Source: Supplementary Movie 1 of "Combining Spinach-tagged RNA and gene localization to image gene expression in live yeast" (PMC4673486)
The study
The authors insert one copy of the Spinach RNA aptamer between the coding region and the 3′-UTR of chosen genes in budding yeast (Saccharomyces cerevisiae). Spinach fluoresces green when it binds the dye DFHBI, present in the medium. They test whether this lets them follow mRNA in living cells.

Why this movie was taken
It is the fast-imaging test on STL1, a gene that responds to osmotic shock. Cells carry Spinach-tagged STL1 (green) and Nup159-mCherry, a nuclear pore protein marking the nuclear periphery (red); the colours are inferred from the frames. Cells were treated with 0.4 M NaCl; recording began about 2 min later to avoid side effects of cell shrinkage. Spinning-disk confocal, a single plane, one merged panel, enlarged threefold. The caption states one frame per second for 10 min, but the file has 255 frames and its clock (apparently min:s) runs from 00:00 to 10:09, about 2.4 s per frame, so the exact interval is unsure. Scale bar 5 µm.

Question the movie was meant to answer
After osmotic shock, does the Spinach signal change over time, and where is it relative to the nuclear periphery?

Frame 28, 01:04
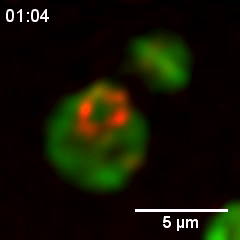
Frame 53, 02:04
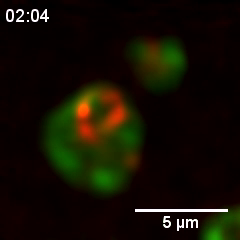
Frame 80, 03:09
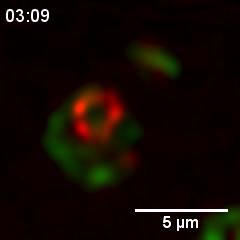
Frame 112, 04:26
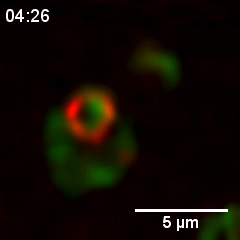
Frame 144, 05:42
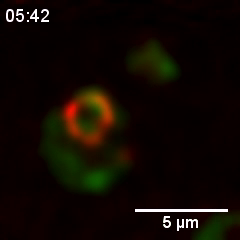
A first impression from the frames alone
Nuclear Spinach signal rises abruptly against a fading cytoplasm, as a broad zone rather than a point. Seen: the ring interior is dark at frame 80 and clearly filled on one side at frames 88-112, while cytoplasm is flat or falling. The zone occupies a large part of the interior at frames 95-109 and looks wider than a diffraction-limited spot. Established: a single gene copy should give a point-like transcription site, and one aptamer per transcript is dim. Inference: the signal may be many released transcripts held in a nuclear domain, or dye binding in an RNA-rich region such as the nucleolus, which lies against the envelope in yeast. The notes did not consider the nucleolus. Timing about five minutes after salt fits Hog1-driven induction but does not prove it.

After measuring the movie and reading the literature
Nuclear RNA dot, already shown in the paper
In one yeast cell, about five minutes after salt shock, a green spot appears inside the nucleus and moves to its edge; the authors already show this event with arrows, and the spot is hardly wider than other green features in this smoothed movie.

When budding yeast meet salt, the kinase Hog1 turns on STL1. The first reader saw green signal fill one side of the nucleus at frames 81-112 while the cytoplasm faded, and suggested a broad zone of released transcripts or the nucleolus. The decisive tests, a marked STL1 gene, a nucleolar marker or an untagged control, cannot be run on these files, so cause stays inferred. Everything below rests on one nucleus.

The rise is real in that nucleus. Green on the side facing the cell centre steps up at frame 82, about 5.2 minutes after salt if recording began at two minutes, from 37 to 66 grey levels. A patch at the spot gains 33; the best of 59 other patches gains 5. The cytoplasm falls slightly. The step is followed by a climb over some ten frames, and the pore ring becomes more complete at about the same time, so focus may sharpen the onset. The interior was not dark throughout: in the first minute it was as bright as the cytoplasm and brighter than later.

The breadth is not established. The spot's median width is 0.99 µm against 0.94 µm for other green maxima. The excess is nominally significant overall, fades among equally prominent maxima, and persists slightly against the later dot outside the nucleus. A few features are narrower, at 0.62 µm. Background grain shows that the images were smoothed, so a transcription site could look this wide; that is inference.

The still frames missed that this is one compact spot on the move. Its brightest point runs from the lower to the upper pole of the nucleus over frames 82-125, with no step above 0.41 µm. This argues against the nucleolus.

The best explanation is the authors' own: new STL1 transcripts at or near the gene. RT-qPCR rises on the same schedule, and Hot1 overlaps STL1-Spinach in 22% of 226 treated cells and in none untreated. Two of two other movies show a focus over a nucleus, but as projections.

The source paper reports the event. Figure 2a is this very cell, arrowed from 210 to 285 seconds; the text calls it a nuclear dot, and the Discussion suggests several transcripts may sit there. A later PP7 study sees a focus from the STL1 promoter within minutes of salt in hundreds of cells.

So time and place are right, the broad zone is not shown, and the finding is already published.

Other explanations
1. Focus change with no new signal: about 10% as the whole cause, about 40% as a contributor to the sharp onset. For: fitted ring radius shifts from 17 to 19 px over frames 75-93; ring above threshold goes from 0.81 (frames 76-78) to 0.96 (88-94), ring red from 141 to 154; the authors say the dot often vanishes out of focus. Against: 59 other patches do not rise; radius by peak position is 0.95-0.97 µm on both sides of frame 82. A dot drifting into the plane by itself is not excluded.
2. Nucleolus or RNA-rich region binding dye: about 4%. For: one-sided, near the envelope at first; untagged GAL1 cells show faint green with DFHBI. Against: the spot moves from the lower to the upper pole in under two minutes. The overlap test cannot be run.
3. Bleed-through or noise: about 1%. Red-green correlation in the nucleus is -0.38 at frame 101, though +0.33 at frame 181; noise does not make a 44-frame continuous track.
4. Broad domain of released transcripts (overlaps with the main explanation): a slight excess width is compatible, but smoothing and the other maxima explain it as well.

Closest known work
PMC4673486 (opened; the source): same cell, same event, same reading as a dot of new STL1 transcripts. Left as new: only the width and track measurements.
PMC7311541 (opened): nearest independent paper. pSTL1-PP7 live reporter; a bright nuclear focus within minutes of NaCl in hundreds of cells, called the transcription site. Same promoter and timing; different tag, 0.1-0.3 M salt, reporter at GLT1.
PMC3682539 (opened): STL1 locus shifts to the nuclear edge in 0.4 M NaCl, and STL1 mRNA export is impaired in nup2 and nup60 mutants; fixed-cell RNA, no live dot.
PMC6572782 (opened): smFISH counts of nuclear and cytoplasmic STL1 RNA; fixed cells.
PMC10997330 (not opened; abstract): pre-mRNA clouds round a gene in mammalian cells, a lead only.

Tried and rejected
Rejected: duplicated frames (none); whole-cell brightening (0 of 59 other patches rise as much); bleed-through. Inconclusive: width against other maxima, where the result depends on which maxima are compared; per-frame Gaussian fits, often at their 1.9 µm bound, and the bottom cytoplasmic blob as a size standard; movie 2, which cannot separate nucleus from what lies above or below it. The bud as a second cell: it dims (85, 62, 58) and has no nuclear ring to score.

